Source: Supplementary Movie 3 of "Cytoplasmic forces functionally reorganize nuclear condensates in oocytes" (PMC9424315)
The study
The authors image growing mouse oocytes to ask whether forces generated by the cytoskeleton in the cytoplasm have any effect on liquid-like condensates inside the nucleus, such as nuclear speckles.

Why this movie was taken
It is a fast, close-up view of nuclear speckle droplets near the edge of the nucleus in live oocytes with no drug or mutation indicated. Oocytes were injected with RNA encoding SRSF2-GFP, a nuclear speckle marker. It concentrates in droplets and is also present, dissolved, throughout the nucleoplasm. The display appears inverted, so darker means more SRSF2-GFP; the grey area is nucleoplasm and the white area lies outside the nucleus. Left panel: NSN oocyte (non-surrounded nucleolus, an earlier stage of late growth). Right panel: SN oocyte (surrounded nucleolus, fully grown). Each is a single optical plane, one frame every 0.5 s, 141 frames, 70 s in total. The clock is in mm:ss. Scale bar 5 µm. Images were smoothed for display.

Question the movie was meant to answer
How do the droplets and the nuclear edge behave over about a minute, and how do the two stages compare?

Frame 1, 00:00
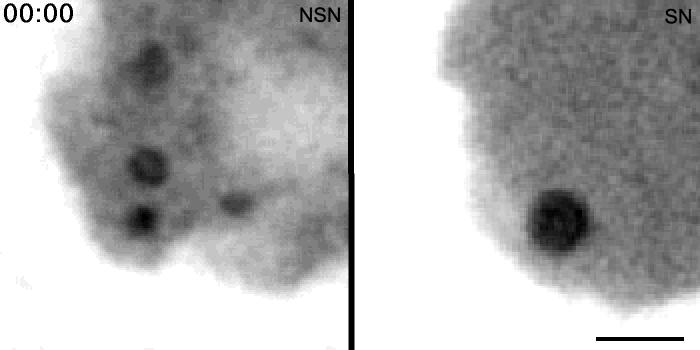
Nuclear speckles in these growing mouse oocytes are liquid-like stores of splicing factors such as SRSF2, which exchanges between the droplets and a dissolved pool in the nucleoplasm. The nucleus around them is bounded by a deformable envelope. In work on mouse oocytes, cytoplasmic actin filaments and myosin-driven vesicles push on that envelope and help centre the nucleus. The experiment asks whether such agitation reaches the droplets inside, moving them, deforming them or helping them meet and fuse.

At the start, the NSN nucleus holds several separate SRSF2-GFP droplets, the clearest about 2 µm across, some rounded and others fainter or irregular, perhaps because they lie partly out of the plane. A large SRSF2-poor region beside them is probably the nucleolus. The SN nucleus shows one rounder droplet of about 3.5 µm near its edge, in more even nucleoplasm. Fewer, larger speckles would fit coalescence during growth and the transcriptional silencing known to accompany the SN state, but one plane cannot count droplets. The round shapes suggest that surface tension dominates. Both nuclei have uneven outlines with shallow indentations, consistent with a soft envelope under uneven load, though a single frame cannot show whether forces are acting now.

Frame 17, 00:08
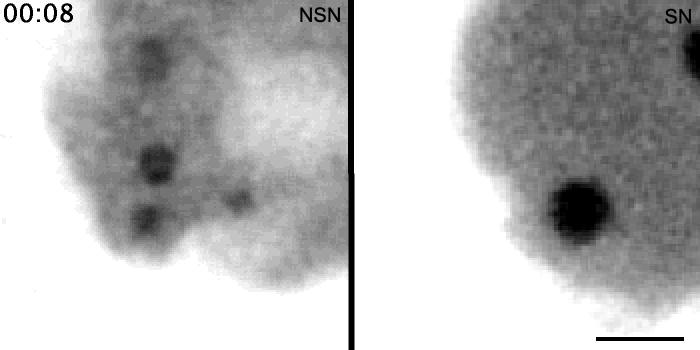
The fully grown (SN) nucleus is being indented beside its droplet, and the droplet moves as this happens. Between about 00:02 and 00:04 the envelope next to the large SRSF2 droplet draws inward by about 1 µm, leaving a shallow notch, and the droplet shifts about 1 µm up the flank. It then moves about 0.8 µm inward at 00:07–00:08. The upper flank also draws in by nearly 1 µm, smoothing the step there, while the flank between barely moves, so the boundary is reshaped locally rather than simply shifted as a whole. A second large droplet appears at the inner limit of the view by 00:06; it has either moved in against the first droplet's travel or risen into the plane. The first droplet's darkening is more likely a focus change than SRSF2 recruitment within seconds.

The NSN droplets move less: the middle one shifts about 0.5 µm and its neighbours about 0.3 µm, in the same direction as a 0.5 µm inward creep of the lower side envelope. Their fading suggests small moves in depth. No droplets fuse. Cytoplasmic forcing is plausible, but untested here.

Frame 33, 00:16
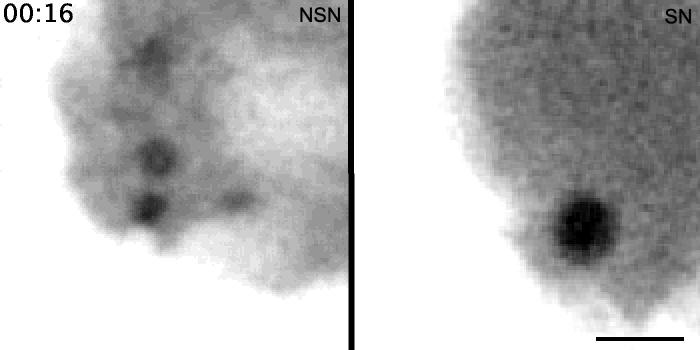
The nuclear envelope is now being reworked in both oocytes, and in the NSN oocyte the nearest droplets seem to respond to it. Its boundary recedes about 1.3 µm below the lowest droplet, and from about 00:13 a shallow dent forms on the side flank while the bulge above holds. The lowest droplet shifts inward about 0.7 µm, largely between 00:10 and 00:12, and the middle droplet about half as far, while the other two hardly move. This graded response fits a local push passed through the nucleoplasm better than whole-nucleus drift. Beside the lowest droplet, pale nucleoplasm thins and its edge retreats by 1 to 2 µm, the start of a cleft toward the neighbouring lobe.

In the SN oocyte, the large droplet wanders, then turns back toward the lower tip, covering about 1.3 µm in the last 2 s and most of that in the last second. The tip had extended by nearly 1 µm by 00:14 but does not move further with the droplet, so part of this motion is relative to the envelope. The second droplet has left view by about 00:11. Back-and-forth motion suggests fluctuating forces, probably cytoplasmic, rather than steady transport. Droplets stay roughly round and none fuse, although the two NSN neighbours end slightly closer.

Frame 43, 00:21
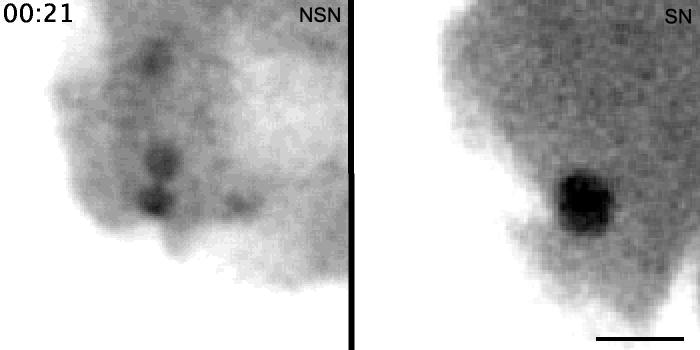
The SN nucleus is being indented locally, and its large droplet moves as the indentation forms. The notch beside it deepens by nearly 2 µm, about half of it after 00:18, until the envelope lies within about 1 µm of the SRSF2 droplet. The droplet travels about 1.4 µm away from the lower tip, most of it between 00:18 and 00:20. The tip barely follows, becoming a narrower lobe as its far side also caves in. Push and displacement are thus close in time, but the droplet moves largely along the flank rather than straight away from the notch, so nucleoplasmic flow or rotation may contribute. It remains nearly round, suggesting surface tension largely resists the deformation.

In the NSN oocyte, the middle and lowest droplets converge from about 2.7 to 2.2 µm between centres and now appear to touch. Both move, the lower slightly more. Their outlines remain distinct, so this is an encounter without demonstrated fusion; a depth offset could also mimic contact. The pale nucleoplasm between the pair and the neighbouring lobe keeps thinning, so the cleft there widens and its edge nears the fourth droplet.

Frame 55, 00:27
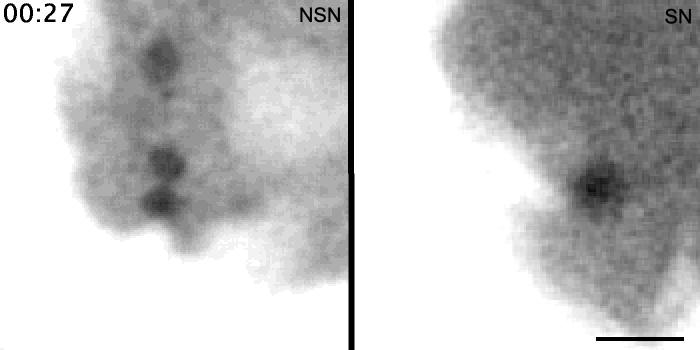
The large SRSF2 droplet in the SN nucleus is now being moved in depth as well as sideways. It shrinks and fades until about 00:24, then partly recovers by 00:26. A droplet that dissolved and re-formed in a few seconds is much less likely than one that bobbed out of the plane and back. It also shifts about 1.3 µm inward and up the flank, a good part of it between 00:26 and 00:27. The notch advances by about 1 µm, so this time the droplet does move partly away from the indentation, strengthening the case for a local push.

In the NSN oocyte, the paired droplets stay about 2.1 µm apart between centres, with a paler seam between them: six seconds of apparent contact have not produced fusion. They may be offset in depth or separated by nucleoplasm that has yet to drain. From about 00:24 the side envelope level with the pair starts to press inward, by about 0.7 µm, while the pair moves about 0.3 µm the same way. The upper droplet shifts similarly, so a small motion of the whole nucleus may add to this dent. The fourth droplet, beside the opening cleft, is fading.

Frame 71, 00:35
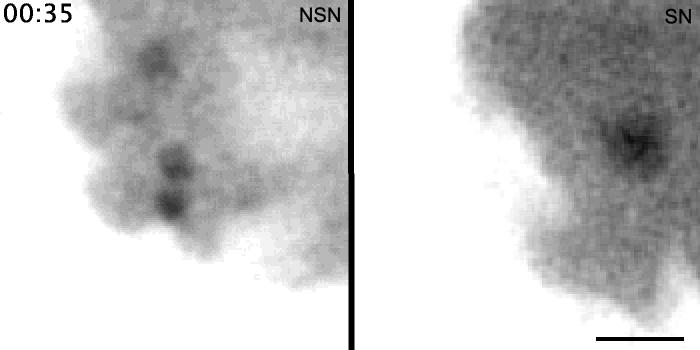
The large SRSF2 droplet in the SN nucleus is being driven deeper into the nucleoplasm, about 3.3 µm inward and up the flank, its longest excursion yet. It advances in bursts of roughly 1 µm with pauses and a brief reversal near 00:32. The upper envelope also draws inward by about 1.2 µm, so some travel is shared, but the notch widens without advancing and the lower tip barely moves. The droplet therefore keeps travelling after the notch stops approaching it, implicating nucleoplasmic flow or nuclear rotation as well as a direct push. It darkens by 00:28, blurs at 00:32–00:33 and recovers by 00:35, another probable excursion in depth.

In the NSN oocyte, the side dent deepens by about 1.2 µm level with the paired droplets, and the pair moves about 0.5 µm inward over the same seconds; both largely stop by 00:33. The upper droplet and bulge follow little. Matching place, direction and timing fit a local push by the envelope, though one event cannot prove it. The droplets remain unfused after 14 s of close apposition. The fourth droplet has faded into the nucleoplasm as the cleft opened beside it, by leaving the plane or by dispersing; this view cannot tell which.

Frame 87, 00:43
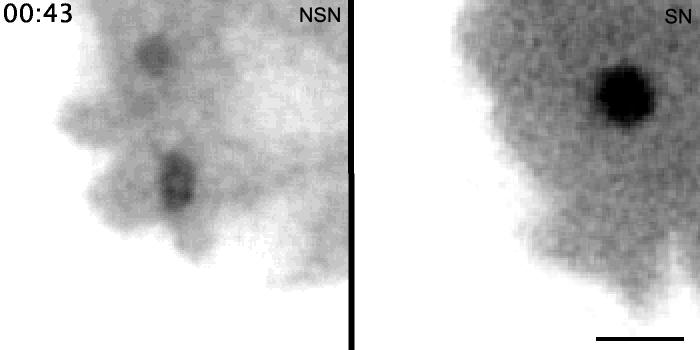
The two touching SRSF2 droplets in the NSN oocyte are fusing, showing that these speckles behave as liquids. By 00:36–00:37 their pale seam becomes a continuous bridge. The waist then fills, giving a smooth capsule by about 00:41 that has shortened from about 4.5 to 3.5 µm by 00:43. It is still about 2 µm wide and not yet round. Surface tension probably drives this, with viscosity limiting it to seconds. The roughly 15 s wait suggests that draining the intervening nucleoplasm or aligning the pair in depth was limiting. The side dent creeps a little deeper nearby and, on the other side, the cleft toward the neighbouring lobe is now fully open, so agitation may have helped, but one event cannot prove it.

In the SN oocyte, the droplet moves another 2.8 µm up the flank, more than half of it before 00:38, with a last step after 00:41. It sharpens to about 3.4 µm across, near its original size, supporting its return from another depth. The notch fills as the flank above it moves outward by 00:43, while the flank below, toward the tip, caves in by about 1 µm. Direct pushing by the notch therefore cannot explain the last step; flow or nuclear rotation fits better.

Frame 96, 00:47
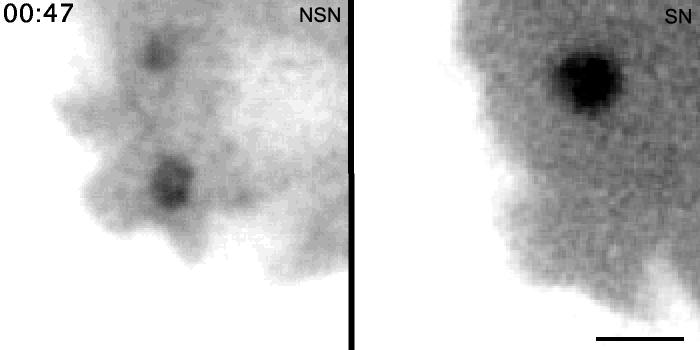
The fused SRSF2 droplet in the NSN oocyte is rounding up, as a liquid does when surface tension reduces its exposed surface. It shortens from about 3.5 to 3.1 µm and broadens from about 2.0 to 2.3 µm while staying in place. No seam returns, which strengthens the case for true coalescence over two droplets overlapping in depth. It is still slightly elongated about 10 s after the bridge formed, suggesting viscous resistance. The bulge above the dent sharpens meanwhile, so the envelope remains under uneven load.

In the SN oocyte, the lower flank springs outward by nearly 2 µm and the cleft beside the tip becomes shallower, so the earlier inward load has probably eased. The droplet turns outward too, travelling about 2.2 µm, mostly after 00:46. It fades at 00:46, is briefly angular, then becomes rounder by 00:47. A depth excursion with motion blur could explain this, though brief deformation is possible. Its outward course fits nucleoplasm being carried along by the relaxing boundary, or nuclear rotation, better than a push from the nearby flank.

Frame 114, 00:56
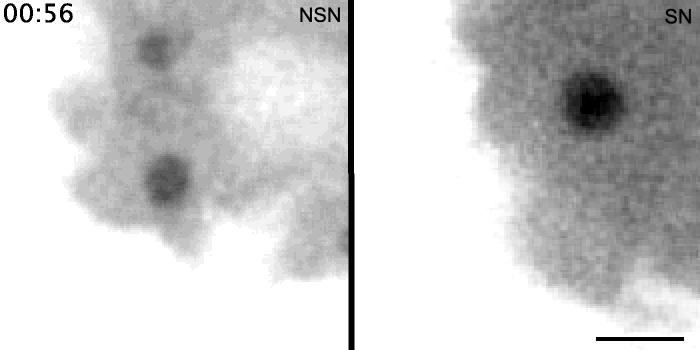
The fused SRSF2 droplet in the NSN oocyte rounds up and is then disturbed again, without separating. Its length-to-width ratio falls to about 1.2 by 00:50, some 13 s after bridging, rises to about 1.3 at 00:55 and ends near 1.25, at about 2.5 by 3.0 µm. Surface tension alone would only make it rounder, so a fresh push or shear on the droplet is the better reading of this late elongation, though tilt in depth could mimic it. Two droplets of about 2 µm should merge into a sphere of roughly 2.5 to 2.7 µm, so its size fits coalescence with volume conserved, although one plane cannot measure volume. The side dent beside it relaxes, its envelope lobe swelling outward by nearly 1 µm while the droplet barely moves, so not every boundary fluctuation displaces it. The upper droplet fades and returns, probably through a change in depth.

In the SN oocyte, the droplet swings about 0.8 µm outward by 00:52, when the upper flank briefly bulges, then reverses after 00:53 to end about 1.2 µm nearer the lower tip. Meanwhile the lower flank dents again and the cleft widens into the tip: the previous easing was temporary. This reversal favours fluctuating forces over directed transport.

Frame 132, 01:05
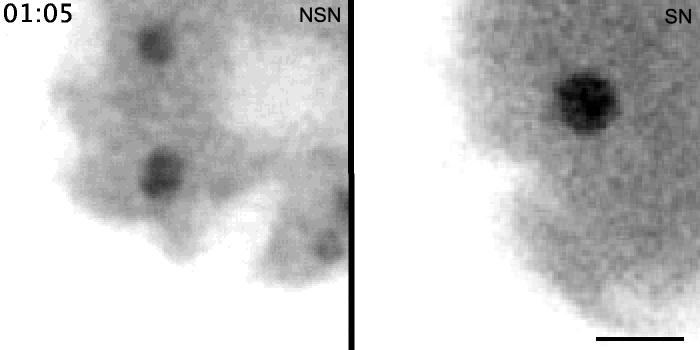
The fused SRSF2 droplet in the NSN oocyte is squeezed out of shape again while its surroundings shift. Its length-to-width ratio rises from about 1.25 to 1.4 between 01:01 and 01:04, the width narrowing to about 2.2 µm, and eases to about 1.3 by 01:05. Over the same interval a lobe of the nucleus moves about 1.2 µm toward it across the cleft, and the side dent on its other flank fills out by nearly 1 µm. The droplet moves about 0.5 µm and stays single. Its second elongation shows continuing disturbance, with changing load from the envelope a plausible source. An SRSF2 droplet inside the moving lobe comes fully into view with it, as if carried by the boundary.

In the SN oocyte, the droplet jitters but ends only 0.4 µm from where it began. It looks elongated at 01:04, with a blunt protrusion toward the flank, and is round again, about 3.3 µm across, a second later. The elongation is clear in only one frame, and the droplet was moving about half a micrometre between frames, so motion during the exposure explains it as well as a brief stretch and recoil under surface tension. Meanwhile the upper flank bulges outward by about 0.7 µm and, after 01:01, a notch cuts in below it by about 1.4 µm.

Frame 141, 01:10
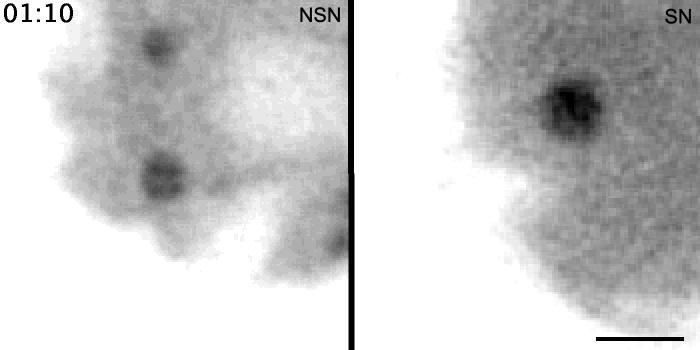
The fused SRSF2 droplet in the NSN oocyte relaxes back to a near-round shape, about 2.5 by 2.8 µm, mainly by 01:08. The recovery takes only a few seconds once the squeeze eases, and its size matches that expected for two merged droplets, so surface tension keeps restoring the sphere despite repeated disturbance. The droplet in the neighbouring lobe moves about 0.6 µm deeper into the nucleus while the lobe's edge draws back about 0.4 µm, so it largely travels with the boundary but not rigidly. The upper shoulder of the side bulge swells by about 1 µm, mostly in the last 2 s.

In the SN oocyte, the droplet wanders in several directions before ending about 0.8 µm from its starting point, closer to the flank, with 0.6 µm covered in the final half second. The shoulder above the notch also moves outward, so they may share local nucleoplasmic flow. Over the minute, both nuclei fluctuate, but the sampled SN droplet takes a typical step of about 0.25 µm each half second, against about 0.05 µm for the paired NSN droplets before they fused. With one oocyte per stage, and neither actin nor myosin disrupted, cytoskeletal forcing remains a plausible inference.

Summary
Nuclear speckles behave here as liquid SRSF2 droplets in nucleoplasm bounded by a soft, fluctuating envelope. In the NSN oocyte, a side dent deepens between 00:24 and 00:33 while the nearby pair of droplets moves inward. That pair had converged by 00:21; it stays apposed without merging through 00:35, bridges at 00:36–00:37 and forms a capsule by about 00:41. It is nearly round by 00:50, is squeezed again near 01:01–01:04 and recovers by 01:08. On its other side a cleft opens from the first seconds to about 00:40, and a fourth droplet fades beside it. Surface tension probably drives the merger, although agitation may have helped bring the pair together.

In the SN oocyte, the large droplet wanders, travels inward and up the flank between 00:27 and 00:43, then swings back outward. It ends about 6.5 µm from where it began, with reversals and probable depth excursions on the way. The envelope dents, relaxes and dents again. Some droplet steps accompany nearby indentation, others do not, so pushing, nucleoplasmic flow and nuclear rotation may all contribute. The movie does not identify the source of force.

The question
The movie answers the descriptive question partly. Both envelopes reshape by one to a few micrometres over seconds, and droplets move in bursts while mostly staying round. NSN droplets shift modestly, about 0.05 µm per half second before fusion, and the fused droplet lies about 1.4 µm from the starting midpoint of its parents. The SN droplet, although larger, steps about 0.25 µm per half second (compare 00:00, 00:35 and 01:10). Fusion is clear in the NSN oocyte (00:35 to 00:50); none is seen in the SN plane, where usually only one droplet is visible. One oocyte per stage cannot establish a stage difference, and nuclear rotation is uncorrected. This movie has no actin or myosin disruption, so it cannot itself show that cytoplasmic forces move droplets. In a companion movie from the study, the droplet in an FMN2-/- nucleus, lacking the formin that builds cytoplasmic actin, hardly moves; that supports the idea with one example.

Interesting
First, the NSN droplets stayed apposed for about 15 s before bridging. Draining nucleoplasm, an interfacial barrier or a depth offset could explain this. I am confident of the delay but not its cause; fast volumetric imaging of many encounters, with and without actin disruption, would test it.

Second, the NSN fusion took about 13 s from bridging to near-round. In a companion movie, a larger SN fusion rounded within about 5 s. SN speckles could be less viscous or have higher surface tension, or sit in less obstructed nucleoplasm, but overlap in depth could shorten the apparent time. Confidence is low; compare relaxation of similarly sized droplets in 3D at both stages. The brief SN elongation at 01:04 lasts one frame and adds little.

Third, the cleft that opens between NSN lobes brings the nuclear exterior closer to the fused droplet and the probable nucleolus. It may be a cytoplasmic invagination, which could focus force deep in the nucleus. The opening is clear in this plane, its identity uncertain, since a lobe leaving the plane would look similar; label lamina, actin and nucleolus together.

